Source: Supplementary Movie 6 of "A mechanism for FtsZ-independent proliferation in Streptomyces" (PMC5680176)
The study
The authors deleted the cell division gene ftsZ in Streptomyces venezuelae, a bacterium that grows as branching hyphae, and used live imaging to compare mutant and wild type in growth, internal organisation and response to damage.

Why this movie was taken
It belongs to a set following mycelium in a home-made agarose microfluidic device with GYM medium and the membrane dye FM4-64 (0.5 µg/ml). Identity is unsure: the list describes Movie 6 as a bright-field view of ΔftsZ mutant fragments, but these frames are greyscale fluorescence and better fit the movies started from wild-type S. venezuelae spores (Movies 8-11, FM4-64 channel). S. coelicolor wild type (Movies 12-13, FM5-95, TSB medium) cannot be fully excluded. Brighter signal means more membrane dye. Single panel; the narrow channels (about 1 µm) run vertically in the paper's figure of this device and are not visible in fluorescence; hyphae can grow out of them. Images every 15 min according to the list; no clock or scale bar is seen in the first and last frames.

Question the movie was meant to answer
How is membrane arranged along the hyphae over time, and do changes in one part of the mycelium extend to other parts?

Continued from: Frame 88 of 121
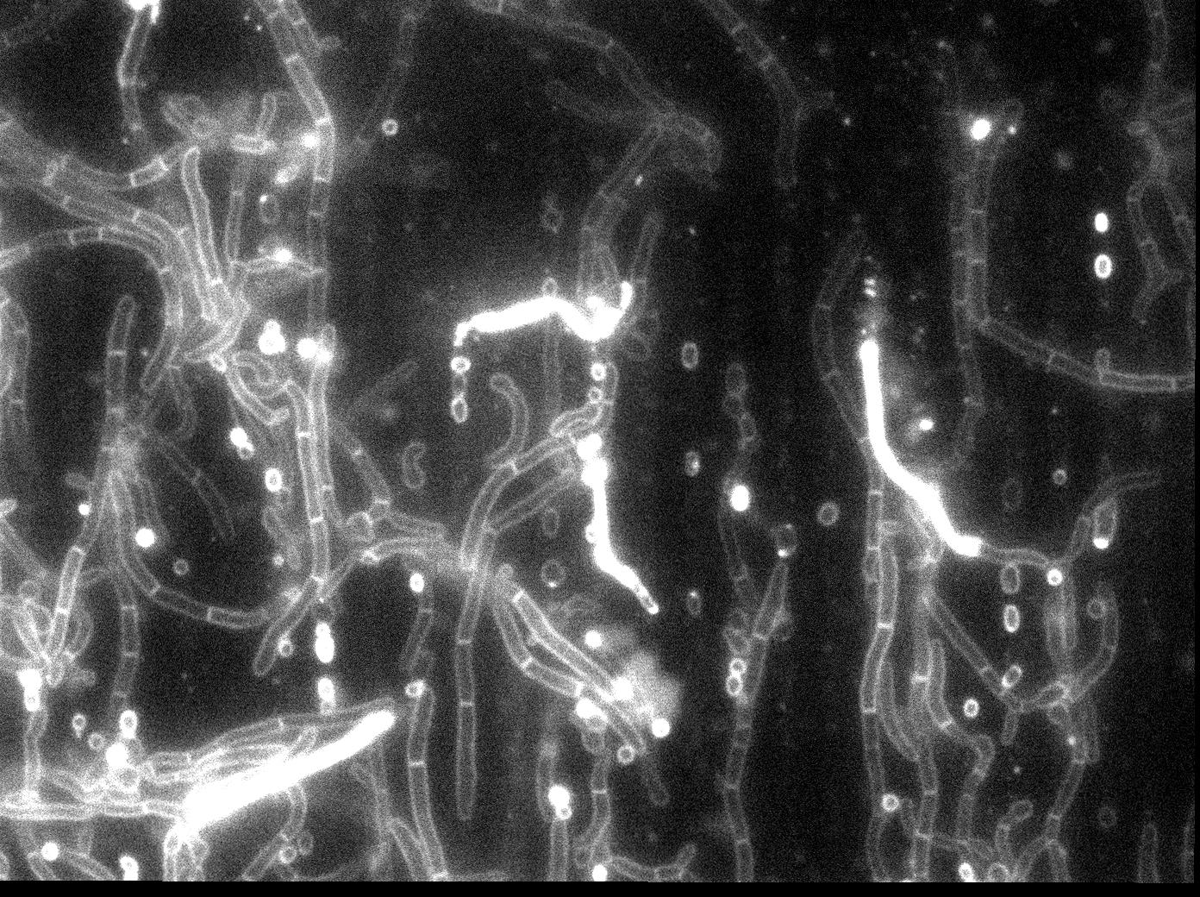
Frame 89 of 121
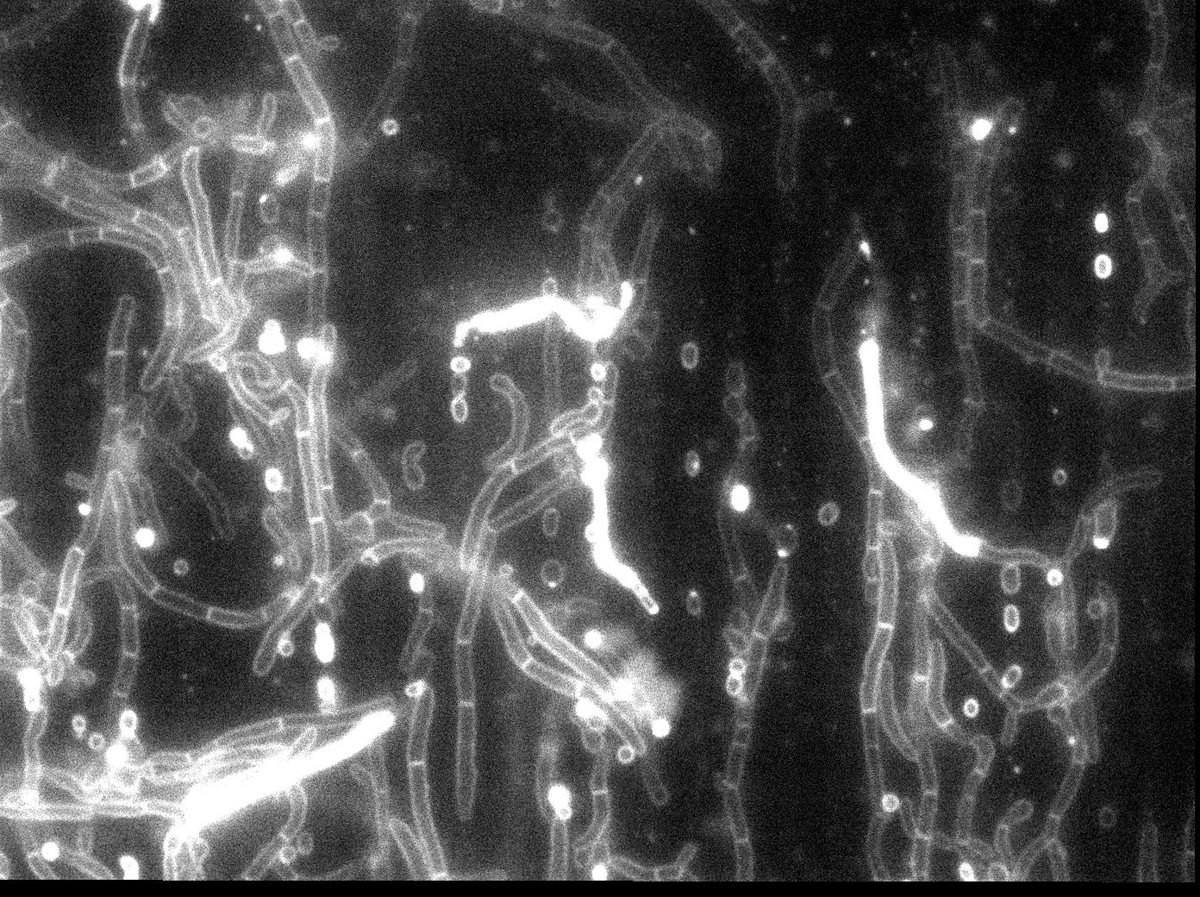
Nothing new happens in the living mycelium over this single interval. Tips and cross-bands keep their places, and no further compartment fills with dye. Envelopes and bands look marginally crisper in places, which a small focus change explains without new membrane.

Only the membrane debris from the right-hand dead hypha changes. The pair of dots just beyond its upper end is gone, and one brighter, elongated spot now lies about two spore lengths farther along the channel axis, beside the tip of a faint neighbouring hypha. The dots probably moved there together or clumped, although at this sampling a different fragment cannot be excluded. Diffusion or slight flow along the channel is enough to explain it. The debris is therefore less tightly held than the last note suggested.

The neighbouring hypha keeps a dark lumen, so this apparent contact has not yet damaged its envelope. The dead segment's lower boundary also still holds.

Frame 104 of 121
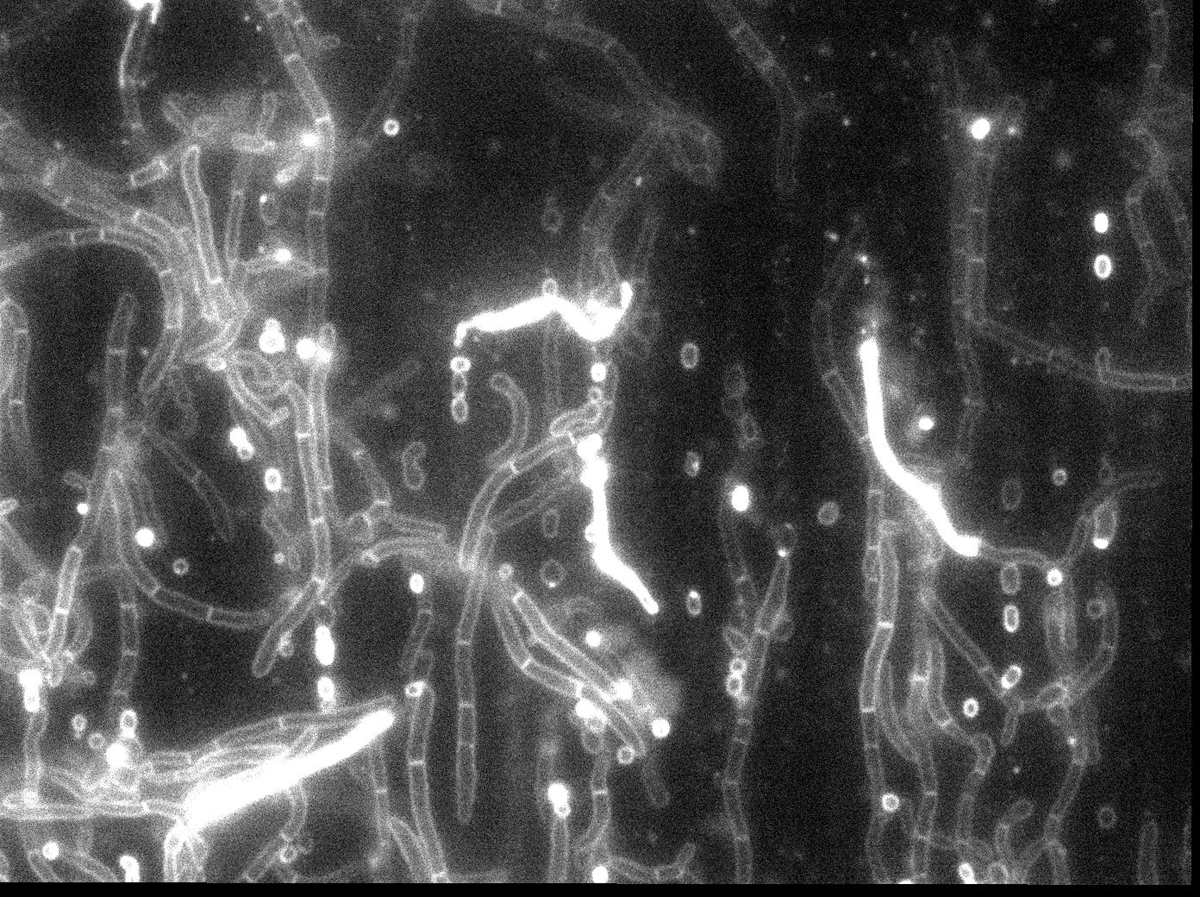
The nearly arrested hyphae still add cross-walls. Over about four hours at the listed interval, the upright right-hand hypha gains a thin band that closes off its tip compartment while the tip creeps forward by about half a spore length, and another band becomes clear near the upper end of the hypha beside it. A third, faint band in the hypha that crosses the central bundle strengthens slightly. Septation has therefore not ended with fast growth, although new bands are now few. Intact compartments keep dark lumens, and no new hyphal compartment clearly fails.

In the central dead fragment, the lumen near its tip brightens abruptly about 45 minutes before the interval ends. This is not a fresh loss of the barrier: that same region was heavily stained earlier and then faded slowly over many hours. The segment behind it brightens at the same moment, so stained contents probably shifted or settled into focus inside one dead hypha. It gives no evidence of damage crossing a cross-wall.

The right-hand dead hypha's lower boundary still holds. The burst cloud thins further, as contents disperse or bleach. Debris beyond that hypha moves back and forth and is again separate dots, favouring loosely confined diffusion over steady flow.

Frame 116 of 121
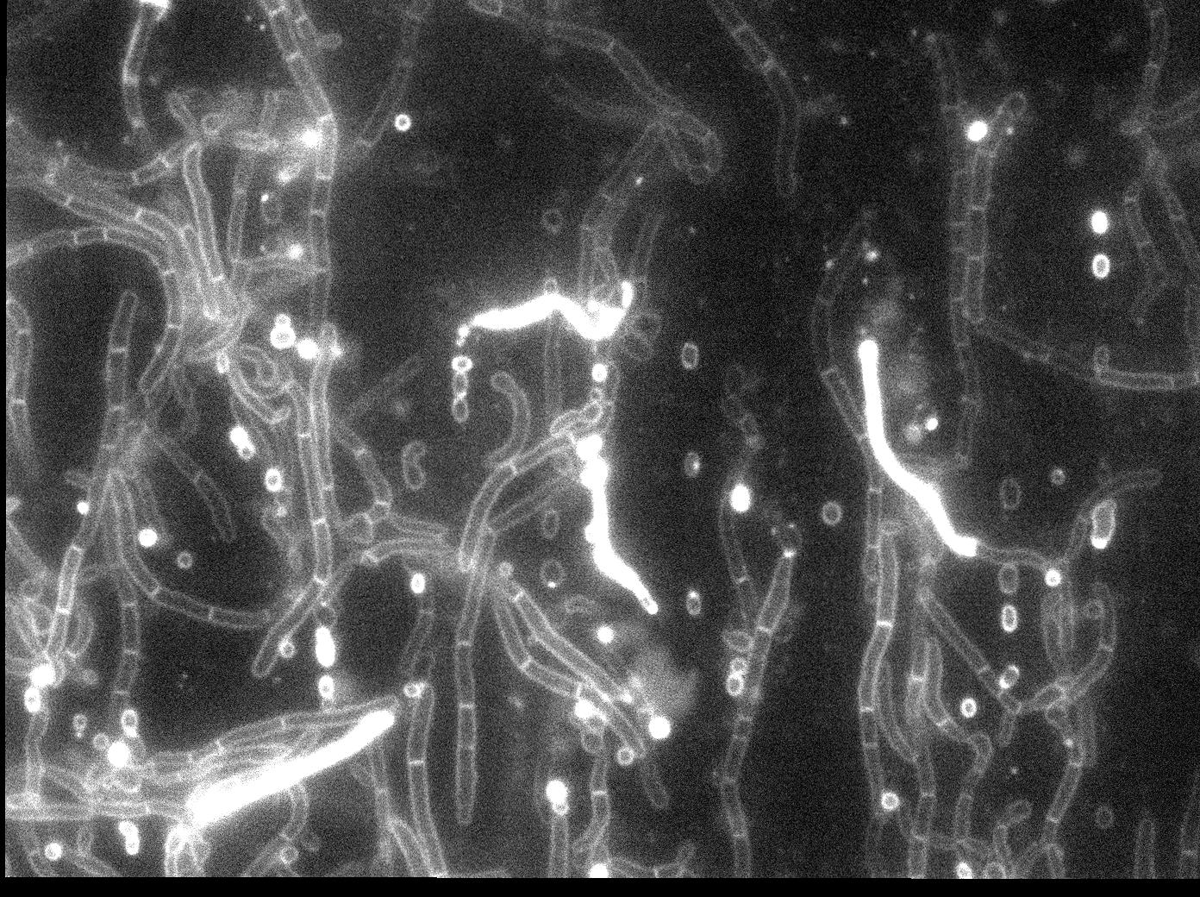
The mycelium stays arrested: over about three hours at the listed interval, tips gain no clear length, cross-bands keep their positions, and intact compartments keep dark lumens. No further hyphal compartment clearly fails. The apparent sharpening of some envelopes and bands at the end comes with a shift of the whole field and a probable focus change, so it is not evidence of new membrane or walls.

The changes are confined to dead material. The lumen near the tip of the central dead hypha dims again, and this starts before the field shifts, so its staining fluctuates as expected of loose contents in a dead tube. The outer end of the horizontal dead germling looks thinner and more broken, which would fit slow loss of contents, although the late refocusing makes that tentative. Membrane debris beyond the right-hand dead hypha keeps rearranging locally, probably by diffusion.

That hypha's lower boundary still holds, with a faint segment beyond it. Damage there has therefore stayed confined for many hours, although FM4-64 cannot show whether the surviving compartments exchange small molecules.

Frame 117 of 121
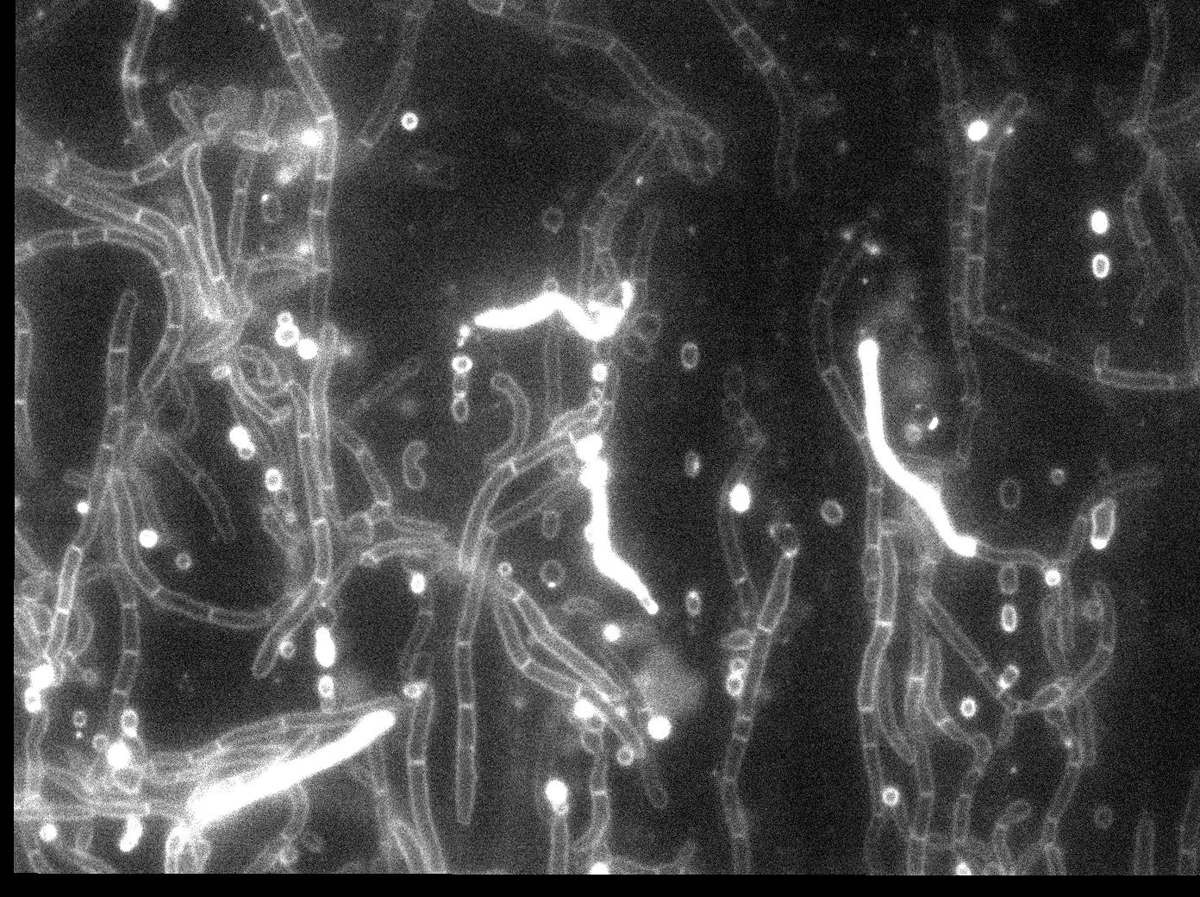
The arrested mycelium does not change over this single interval: tips gain no length, cross-bands keep their positions, and intact compartments still exclude FM4-64 from their lumens. The right-hand dead hypha's lower boundary also still holds. Small differences in envelope sharpness come with another field shift and probable refocusing, so they do not show new membrane or walls.

What moves are loose pieces. Several ungrown spores shift by less than their own length, and one beside the curled hyphae left of centre tilts from upright to oblique, while the hyphae around them stay put. These cells probably lie free in the channel and are jostled by fluid or the stage movement; reorientation without elongation is not germination. Membrane debris beyond the right-hand dead hypha also rearranges locally. Neither movement is followed by dye filling a neighbouring hypha, so there is still no sign of spreading damage.

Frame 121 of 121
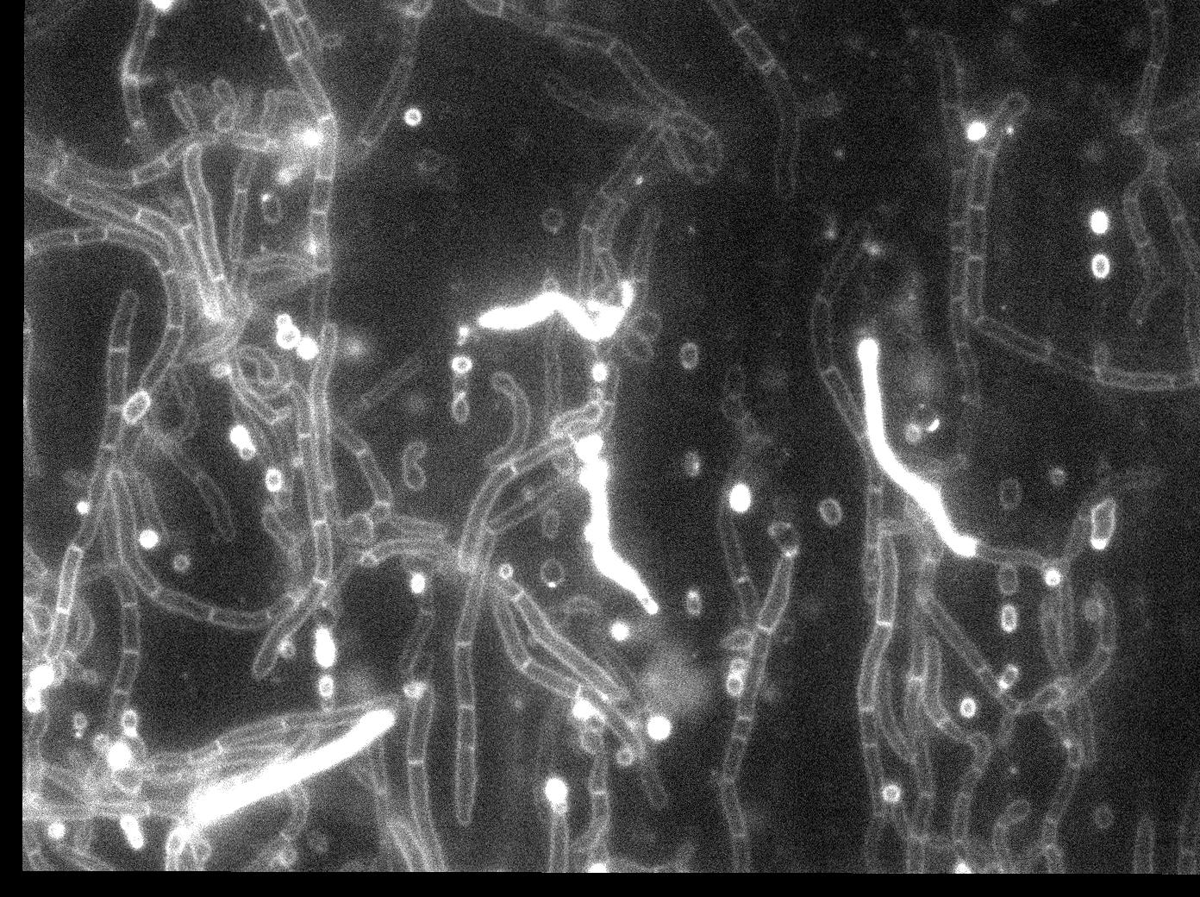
The mycelium ends the movie still arrested: over about an hour at the listed interval, tips gain no clear length, cross-bands keep their positions and no further hyphal compartment fills with FM4-64.

The one new feature is an oval, brightly outlined cell that appears within a single interval where two hyphae meet at the left, then stays put. It is spore-sized, wider than the hyphae and has a darker lumen, so it is probably a loose, ungrown spore that drifted in and lodged there. Growth or a new compartment would hardly appear fully formed so quickly, although sudden staining of a cell already there cannot be excluded. Its neighbours stay unchanged.

Membrane debris beyond the right-hand dead hypha rearranges again, while that hypha's lower boundary still holds. Overall, cross-bands divide the hyphae and often confine damage for hours, but not always. Those FtsZ-type cross-walls favour wild type, without proving the strain.

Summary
Streptomyces spores push out germ tubes that extend at their tips, and cross-walls then divide the hyphae into joined compartments. Times assume 15 min per frame. At 0 h most cells were spores with only their surface stained. By 3.75 h many had germinated, unevenly, and by 7.5 h persistent FM4-64 bands crossed the lumen behind advancing tips. Between about 7.75 and 8.5 h three hyphae filled abruptly with dye, probably because their envelopes failed; one released a blob at its tip, and a cloud of burst material followed at 9.25 h, while nearby tips kept growing. A fourth hypha failed near 12.5 h. By 13 h extension had slowed and by 17 h it had almost stopped, with the last slow creep over by about 26 h. New bands kept appearing in blank stretches of hypha during this slowing, into the interval from 21 to 26 h. Most hyphal lumens stayed dark, compact spores failed singly, and dead hyphae lost or reshuffled their stained contents. The arrest was therefore not general lysis.

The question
The movie answers this partly. Membrane lies mainly in the envelope and in discrete bands across the lumen, clearest in frames 84–121, with little internal membrane resolved between them. Damage is often local: in the right-hand hypha, dye stops at a former band from frame 34, and that boundary still holds in frame 121, about 22 h later. It is not always contained: staining passed an apparent band at the upper left by frame 54, although separate failures are possible. In S. venezuelae lacking SepX, which makes almost no cross-walls, lysis is frequent (PMC8748795), which fits a protective role. FM4-64 cannot separate cross-walls from cross-membranes; the latter can block protein movement without a wall (PMC4909990). Nor does it show small-molecule exchange. On identity, wild-type spores in the paper's Movie 9 show the same bands and sudden dye-filling, whereas hyphae in the file labelled Movie 8, which looks like ΔftsZ fragments, carry irregular bright masses. This movie is therefore very probably a wild-type spore movie, although the species is not proven.

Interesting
First, septation outlasted fast tip growth. New bands appeared between bands that were already sharp, singly and hours apart, up to the closing-off of a nearly stopped tip. I am fairly sure of this, because nearby bands control for focus and dye; whether each is a walled septum is not shown. FtsZ-GFP and pulsed fluorescent D-amino acids would date each one.

Second, tips across the field slowed together while envelopes stayed intact. This could be a shared response to nutrients, light or dye. The arrest is clear; its cause is unknown. Varying exposure, dye and medium flow, with DivIVA-GFP and a membrane-potential dye, would separate these.

Third, one boundary held beside a dead segment for about 22 h, while staining passed an apparent band in another hypha. Septum age or completeness may decide which holds, but that is a guess. Laser-killing single compartments, with a cytoplasmic fluorescent protein and a wall label, would test it.

